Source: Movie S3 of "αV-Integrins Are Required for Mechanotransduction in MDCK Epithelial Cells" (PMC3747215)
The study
The authors deplete individual integrin subunits by RNA interference (knockdown, KD) in MDCK cells, a canine kidney epithelial line, and test how the cells adhere to, spread on and respond mechanically to extracellular matrix substrates.

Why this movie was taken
To follow the dynamics of focal adhesions (cell-matrix contact sites) in living cells. Cells stably expressing GFP-vinculin, a marker of focal adhesions, were trypsinized, seeded in serum-free medium on glass coated with collagen I, and left to settle for 30–60 min before imaging. Three panels, labelled in the frames: left, control; middle, integrin αV-KD; right, integrin β1-KD. Grey levels show GFP-vinculin, imaged by TIRF (fluorescence close to the glass) with a 63x oil objective. One frame every 3 min for 4.5 h; the printed clock runs from 00:00 to 04:30 (h:min) and counts from the start of imaging, not from seeding. Scale bars 20 µm; the bar is longer in the right panel, so panel magnifications differ.

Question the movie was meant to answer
Where does GFP-vinculin gather in each cell type, and how long do individual vinculin-positive foci last?

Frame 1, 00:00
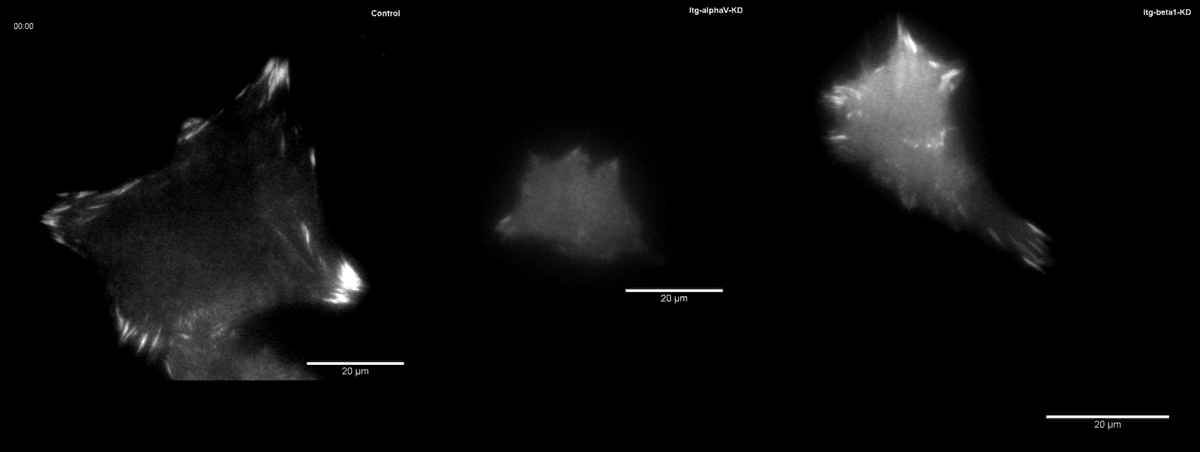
These MDCK cells grip collagen I through integrins, which bind matrix outside and, through talin, link to actin inside. Actomyosin pull stretches talin and exposes vinculin-binding sites, so vinculin gathers and reinforces contacts that carry load. It also joins talin at nascent contacts under minimal load (PMC8009661), so GFP-vinculin marks recruitment rather than force. GFP-vinculin outside foci is largely an unbound pool. In other work, β1 integrins, especially α2β1, are the main collagen I receptors, whereas αV integrins mostly bind RGD ligands such as vitronectin and fibronectin. The knockdowns therefore ask which family builds these adhesions and how long each focus lasts. Without serum, αV ligand would probably have to come from the cells themselves.

Already attached for at least 30–60 min, the control cell has spread to about 65 µm and concentrates vinculin in elongated foci at its corners. Their inward-pointing long axes and the concave edges between them suggest contractile actin pulling on a few anchored sites. A second lobe, either a neighbour or part of the same cell, adjoins its lower margin and is cut by the frame. The αV-KD cell is only about 30 µm wide, its vinculin mostly diffuse with a few small foci at edge points. The β1-KD cell nevertheless has clear peripheral foci, streaks at the tip of a tapered extension and a row of small internal spots, so it can still assemble adhesions, perhaps through αV integrins or residual β1. One frame of single cells gives no lifetimes, and brightness may not compare between panels.

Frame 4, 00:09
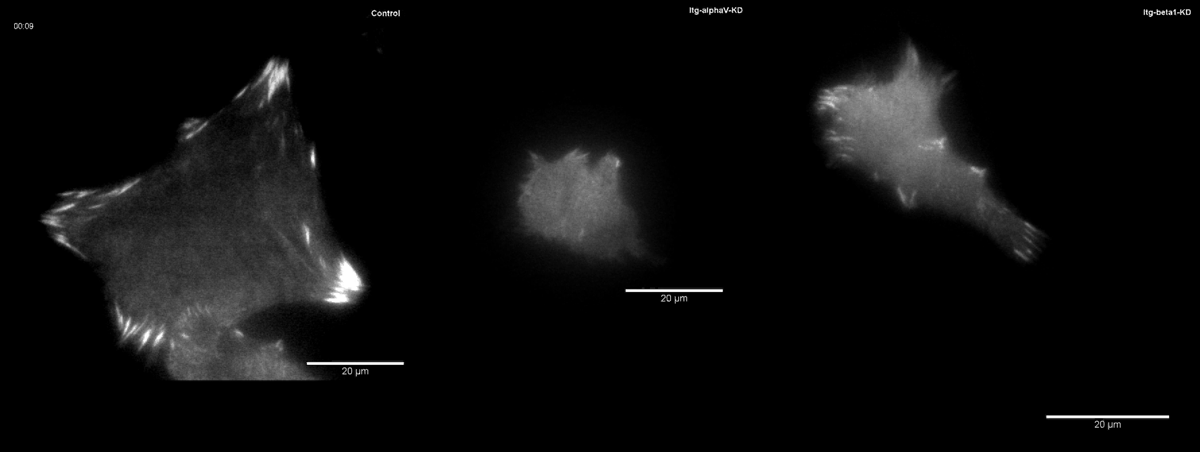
The β1-KD cell is rebuilding its grip on the matrix within minutes, while the control holds its anchors. Its large foci at the upper tip and shoulder stay vinculin-rich through 00:06, then nearly vanish by 00:09. The dim tip is still in place, so vinculin loss appears to precede retraction. A local drop in actomyosin tension or active disassembly could explain this, although slight lifting out of the TIRF field could contribute. Meanwhile, parallel foci multiply along the opposite side, and new ones mature beside the tapered extension and on the lower edge. The extension's tip draws back about 2 µm but keeps its streaks, so turnover is local rather than cell-wide.

In the control, the main corner foci persist throughout, suggesting stably loaded anchors lasting at least 9 min. The αV-KD cell loses a corner focus early as that corner retracts and the cell rounds. Only small edge foci remain, one brightening late, so its adhesions probably seldom mature.

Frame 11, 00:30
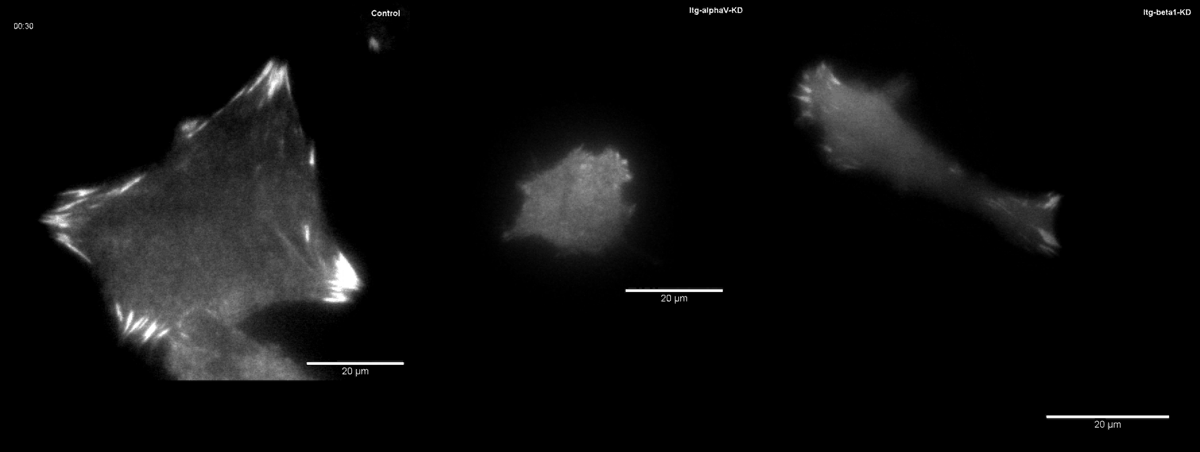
The β1-KD cell is polarizing its grip, concentrating vinculin at two opposite ends while abandoning contacts along its flanks. Its upper projection withdraws by 00:12, regrows with vinculin streaks by 00:18–00:24, then dims by 00:27 and shrinks to a stub. This repeat strengthens the idea that vinculin loss comes with or just before retraction, and those streaks last under about 10 min. The lower-edge focus fades after 00:18, and the side foci mostly go. Meanwhile the extension advances about 2–3 µm and fans into two vinculin-rich prongs with a concave edge between them, while the opposite end moves outward. The cell lengthens and its middle narrows, probably because tension runs between the surviving anchors.

The control keeps the same corner foci throughout, so many last at least 30 min. The αV-KD cell extends one new corner with a small focus around 00:15 and draws in another. Its foci stay small and brief, and it gains little spread area.

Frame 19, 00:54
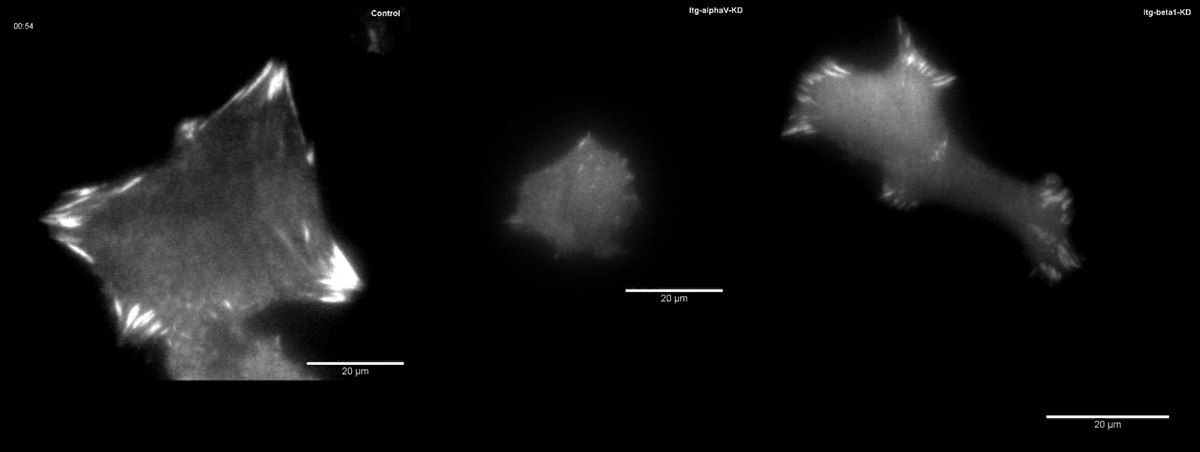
The β1-KD cell now spreads again by pushing out new edges and anchoring them, so the two-ended grip I described at 00:30 was transient. At its upper stub, a dim lamella spreads past the first few foci by 00:42. Small streaks fill it by 00:45, then become brighter, thicker and aligned along the edge by 00:51–00:54. This order suggests actin-driven protrusion, then nascent contacts maturing under actomyosin pull, without normal β1 levels. A new lower-flank protrusion holds a cluster of foci from about 00:39, while foci gather at the neck and both ends fan wider.

The control keeps its main corner clusters, now lasting at least 54 min, though foci along its right edge fade, so stability is greatest at the corners. The αV-KD cell rounds by 00:39, then pulls out new points with one small focus at the upper tip; its reshaping brings neither lasting foci nor clear spreading.

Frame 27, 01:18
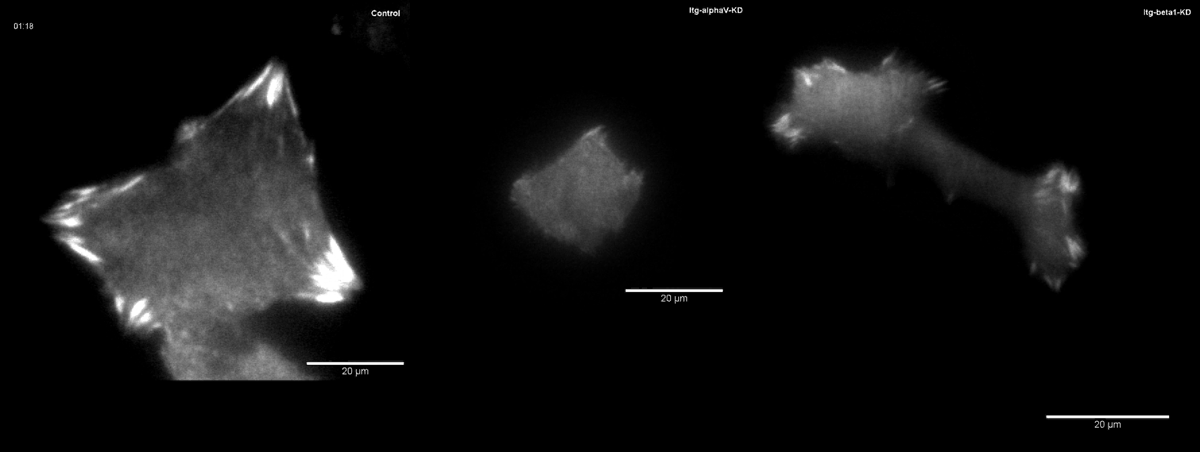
The β1-KD cell returns to a two-ended grip, so that state recurs. At its upper projection, separate foci consolidate into two thick, vinculin-rich bundles by 01:03, brighten to 01:09 as the projection draws in, then shrink to almost nothing by 01:18. Unlike the earlier retractions, vinculin rises before it is lost. Rising actomyosin load probably reinforces this contact before it disassembles or slips, although edge folding could add signal. Shoulder foci fade by 01:09 and reappear by 01:15 on a renewed edge. The lower-flank cluster condenses to one focus, then disappears by 01:18, leaving a faint retraction fibre. Meanwhile, foci strengthen at the far corner and the extension's upper prong.

The control's main corner clusters now persist for 78 min, with growth at the lower right and partial loss at the lower left: stable sites, remodelled internally. The αV-KD tip keeps a small focus for 24 min, so "brief" was too strong, though its 2–3 µm shift could mean replacement. The cell still does not spread.

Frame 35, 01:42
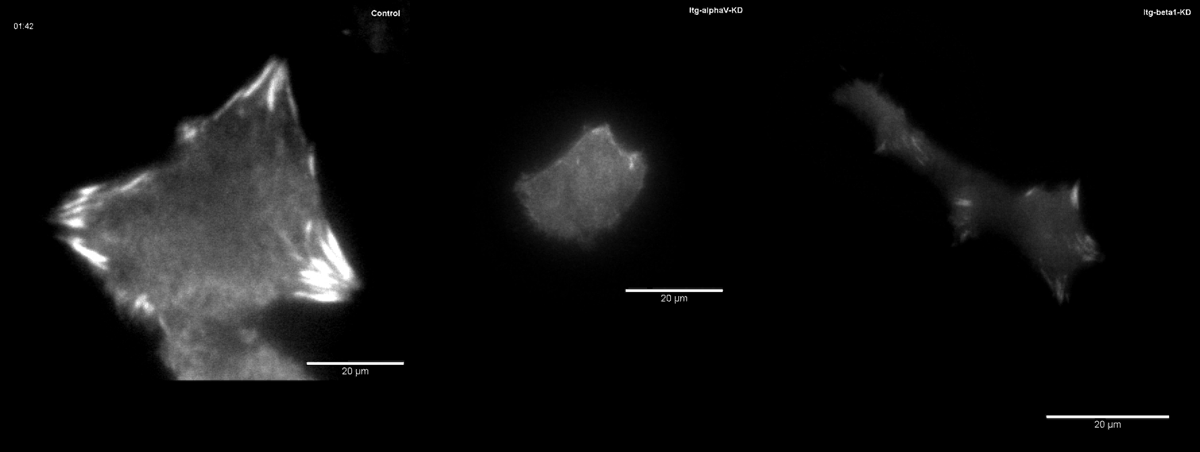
The β1-KD cell reverses its balance, dismantling the grip at its broad end and shifting toward the former extension. The shoulder foci vanish within 3 min and that margin collapses by 01:21, leaving the neck so dim that the two halves look almost separate; it has probably thinned or lifted from the glass, although two joined cells are not excluded. The far-corner foci hold until about 01:30, by which time short new streaks fan along the upper edge, so assembly continues here even as old anchors fade. This fan is lost too: by 01:42 the tip has drawn in about 10 µm, vinculin-poor and trailing fine retraction fibres. The opposite end widens and advances about 2–3 µm, probably as contraction pulls the body toward its surviving anchors.

On the mid-flank, one focus strengthens from 01:30 and stays nearly fixed to the substrate while a protrusion grows past it and gains further foci. Not every β1-KD contact is therefore short-lived.

The control's apex, left and lower-right clusters now persist for 102 min, but the lower-left cluster is disassembling, down to about a third of its peak vinculin signal. The αV-KD cell builds a small right-corner focus from about 01:24, clear by 01:39, with a concave edge running to its tip, but does not spread.

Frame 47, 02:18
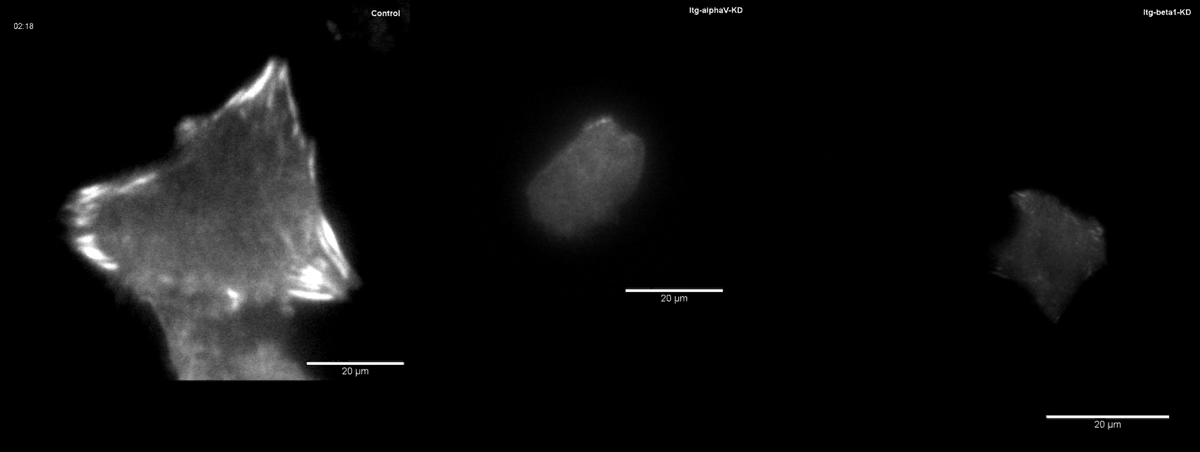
The β1-KD cell gives up its long arm and gathers its body over the opposite end, shrinking from about 50 to 20 µm long. Vinculin first strengthens in streaks along the arm and at its tip by 01:48. The arm then loses most of these foci and the tip recoils roughly 16 µm by 01:54, again consistent with contractile loading before contacts fail. The surviving end also lets go in part: its thick upper bundle, held for over 30 min, is gone by 01:51, while its right and lower contacts stay. The mid-flank anchor fades by 01:54, about 20–25 min after it strengthened. Outside the withdrawing edge, a vinculin-positive remnant stays behind at 02:09–02:12, probably because the membrane or tether gave way before the adhesion did, and is gone by 02:15. Meanwhile, the upper edge protrudes and gains small foci from 02:00, showing that assembly continues.

The control gives up its lower-left anchor: that cluster is essentially gone by about 02:00, while the apex, left and lower-right clusters reach 138 min. The left corner blunts by about 3–4 µm and the lower-right foci thin, so anchored sites still remodel. The αV-KD cell keeps its right-corner contacts, some 40 min old, until about 02:12, then loses them and rounds, holding small foci along its tip.

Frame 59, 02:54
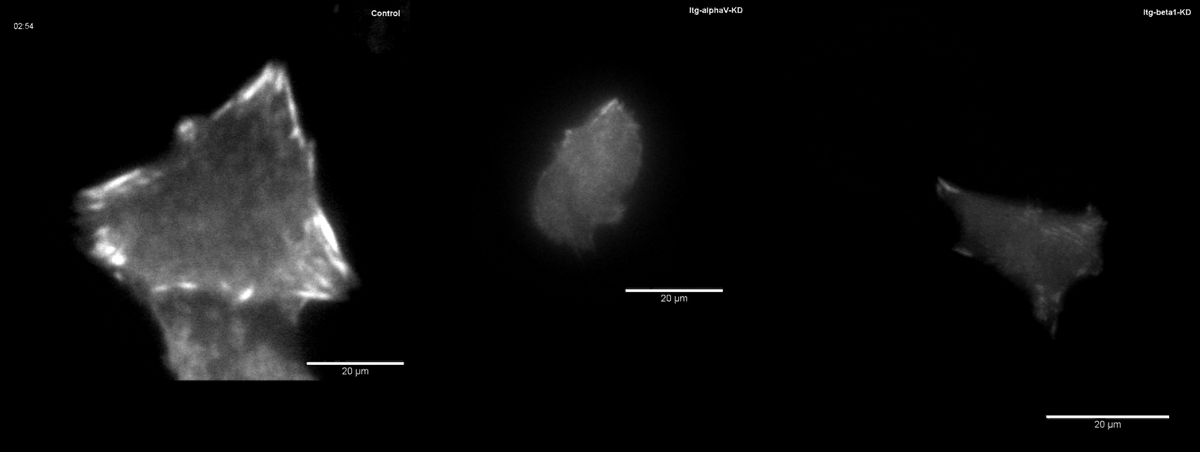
The β1-KD cell rebuilds a front and spreads again, growing from about 20 to 30 µm long by 02:42. A protrusion on its left flank advances about 10 µm by 02:30 with fine streaks near its edge, while the old lower tip withdraws. At this new end the streaks condense into two bright bundles by 02:42. One fades as its prong retracts at 02:48; the other narrows to a single streak on a drawn-out tip by 02:54. This is again consistent with load-driven maturation, then selection of a few anchors, with the brighter phase lasting only about 10–15 min. A lower protrusion then extends roughly 5 µm, filled with new foci.

The control keeps its apex and lower-right clusters to 174 min, although the left corner retreats about 3 µm and loses foci at its tip. New foci line the border with the adjoining lobe; these may be matrix contacts at a new margin of the control or, if the lobe is a neighbour, vinculin at tensed cell–cell junctions. The αV-KD cell strengthens its tip focus around 02:30–02:36 and lengthens slightly. From 02:42 it also sends out a point on its upper-left edge that keeps a small focus to 02:54, while its ragged lower edge gains no lasting foci.

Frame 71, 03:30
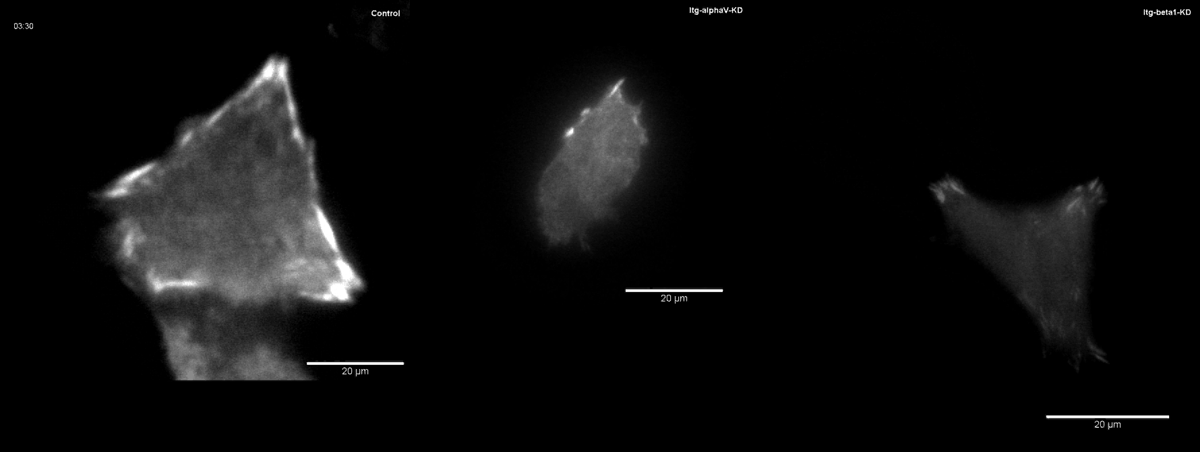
The β1-KD cell loses its left arm once more, then rebuilds it and settles onto three main corners. By 02:57 the drawn-out tip and its streak are gone and the edge has recoiled about 8 µm; a lamella refills almost the same ground by 03:03, already lined with new foci. Fast recovery beside a still-anchored body shows that losing a contact does not stop this cell from protruding. Foci then hold at the upper-left corner (from 03:03), the upper-right corner (strongest from 03:18) and the lengthening lower end, while the right-flank corner flattens by about 03:15. A left-flank protrusion gains foci by 03:12, keeps them to 03:24, then is lost by 03:30. Contractile tension probably favours the corners that hold. The upper-left cluster lasts at least 27 min, though individual streaks may exchange within it.

The control's anchors are not permanent: the cluster on the lower limb of its left corner fades progressively from about 03:00 as that margin draws in, while the lower-right corner brightens. Along the border with the lobe one focus disappears while others merge into a continuous line, and a dim strip opens beneath it, so the lobe has probably thinned or lifted there.

The αV-KD cell assembles a row of foci along its upper-left edge. One lasts about 30 min, and the tip extends roughly 4 µm as a vinculin-rich spike, yet the cell barely spreads.

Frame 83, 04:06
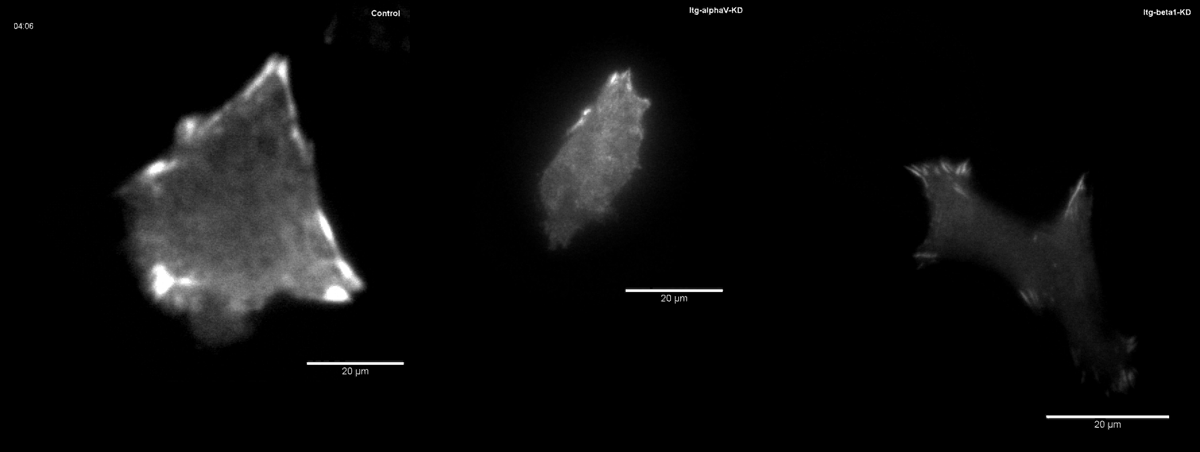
The β1-KD cell is spreading out between its corners again, lengthening from about 40 to 50 µm. Its upper-left end grows a second prong with foci by 03:42–03:48, then a lamella whose leading edge carries a row of inward-pointing streaks by 04:06. The lower end advances with new foci, while the waist thins between concave edges, probably because actomyosin pulls between the ends. The upper-right corner lasts throughout but narrows to one long streak, and a left-flank focus shifts about 6 µm toward the cell centre, by sliding or replacement.

In the control, the adjoining lobe shrinks to a stub. Its far margin enters view around 03:48 and moves some 8–9 µm toward the control by 04:06, while the stub stays joined to the control's edge. A neighbour pulling back toward a body outside the view should move the other way, so the lobe is more likely a trailing part of this cell, or a small neighbour being drawn under it. The left end of the border line brightens into a thick focus beyond the stub, favouring a matrix contact there. The left corner retreats about 5 µm and loses vinculin at its tip, and a new focus begins on the upper-left margin by 04:06.

The αV-KD cell's upper-left row dims to one small focus by 03:48, then rebuilds from 03:54. Its spike blunts into a tip with several foci, without net spreading.

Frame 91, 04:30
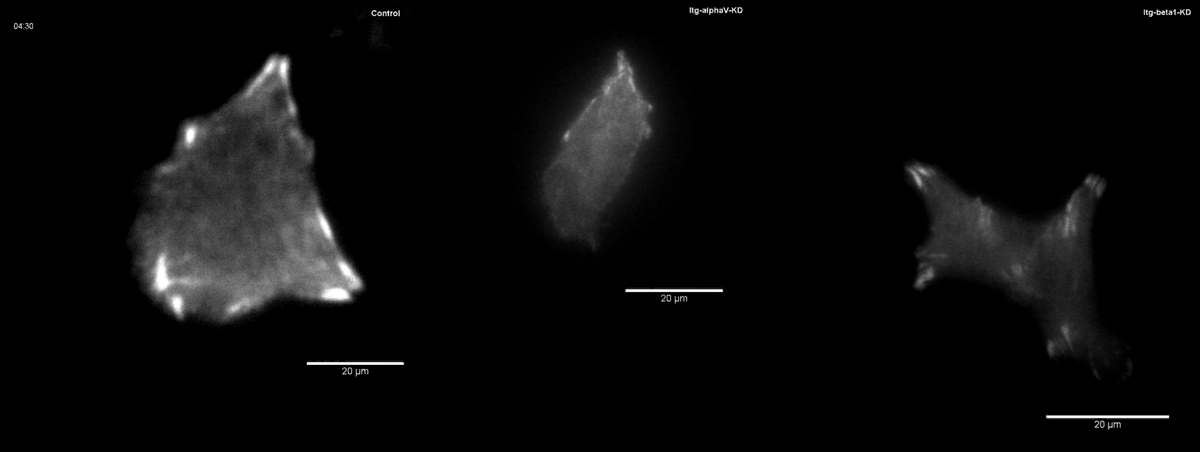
The β1-KD cell redistributes its vinculin-rich contacts again, rather than reaching a stable grip by the end. Its upper-left row of streaks collapses into a tight pair as the edge beside it draws in, while the upper-right streak fans into several prongs. At the lower end, tip foci fade from about 04:15, leaving a dim, rounded rim that may be detaching membrane. New foci strengthen roughly 8 µm nearer the body, probably taking up the load; others brighten on the lower-left prong and, from 04:24, on the concave upper edge. From 04:18 an oblique seam crosses the waist, dividing a brighter half from a dimmer one. It could be a fold or the border between two overlapping cells, so this footprint may not belong to one cell alone.

The control pulls its margin smooth: its left-corner focus fades progressively as the tip retreats about 3 µm, while a focus strengthens just above it on the upper-left margin. The last of the lobe merges into the lower margin, where two further foci grow, so new anchors replace the lost ones along a shorter, rounder edge. The apex and lower-right corner have kept vinculin for the whole 4.5 h, although individual foci may have exchanged.

The αV-KD cell strengthens its upper-left row until about 04:18, then loses most of it. The tip sharpens into a spike again without spreading, so its maturing foci still do not support a larger footprint.

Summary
Integrins hold the MDCK cells to collagen I, actomyosin pulls on these contacts, and vinculin gathers at them. The control holds a broad, concave-edged shape, with vinculin at its corners. Its apex and lower-right clusters last all 4.5 h; the lower-left cluster is gone by about 02:00, the left corner's lower limb fades from about 03:00, and the left corner withdraws by 04:30 as new foci grow along the lower and upper-left margins. The β1-KD cell repeatedly protrudes, assembles streaks, strengthens a few anchors and loses them. It is two-ended at 00:30 and 01:18, drops its long arm by 01:54, shrinks to about 20 µm, respreads by 02:42, loses and regrows an arm between 02:54 and 03:03, stands on three corners at 03:30 and is rearranging again at 04:30. The αV-KD cell stays small, with few foci until about 01:24, then gains stronger foci at its right corner, tip and upper-left edge. It elongates from about 33 to 43 µm but gains little area. Together, these behaviours suggest that spreading depends on how many contacts mature, and where, as well as on whether they form.

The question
The movie answers partly. Vinculin gathers in large corner foci in the control (00:00–01:42), in small, sparse edge foci in the αV-KD cell (00:54, 03:30), and at protrusion tips, corners and some flanks in the β1-KD cell (00:54, 03:30, 04:30). On average about 37 foci are detectable at a time in the control, 16 in the β1-KD cell and 5 in the αV-KD cell. Tracked foci seen at least twice last a median of about 20 min in the control and 12 min in both knockdowns. The larger difference is in the long-lived ones: the most durable tenth exceed about 90 min in the control but only 30–40 min in the knockdowns. Some knockdown clusters still last over an hour, such as the β1-KD upper-right corner (about 03:03–04:30) and the αV-KD upper-left edge. Location is clear for these cells; lifetimes are approximate, because foci may exchange within clusters between 3-min frames, brightness differs between panels and the control loses sharpness in the first hour. One field per condition, possibly holding two joined cells in the β1-KD panel, cannot establish a general knockdown effect. In the paper's lower-magnification spreading movie, most cells of both knockdowns are still round at about 70–80 min, when most controls have spread, so a well-spread β1-KD cell is probably not typical at that stage.

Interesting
1. The β1-KD cell keeps building foci on collagen I without serum. αV integrins bound to cell-secreted fibronectin, or residual β1, could explain this. Assembly is certain; the receptor is unknown. Test by staining both integrins in the foci, blocking αV acutely, and depleting fibronectin.

2. Some β1-KD contacts gain vinculin before losing it as the edge retracts (01:03–01:18, 01:45–01:54), perhaps because load rises until the bonds or the substrate link fail. In another cell type, a local rise in traction precedes adhesion sliding and disassembly (PMC11217342). Other sites lose vinculin without a visible rise, so I am moderately sure of the pattern and unsure of the cause. Combine traction force microscopy or a vinculin tension sensor with faster imaging and mild myosin inhibition.

3. The control's lower-margin foci grow as the adjoining lobe shrinks toward it and merges with its edge (about 03:48–04:30). If the lobe is the cell's own trailing part, the cell is re-anchoring a shortened rear; if it is a small neighbour, load may be passing from a cell–cell border to matrix. The direction of movement favours the first, with moderate confidence. Co-image a membrane marker with E-cadherin and paxillin in a wider field.

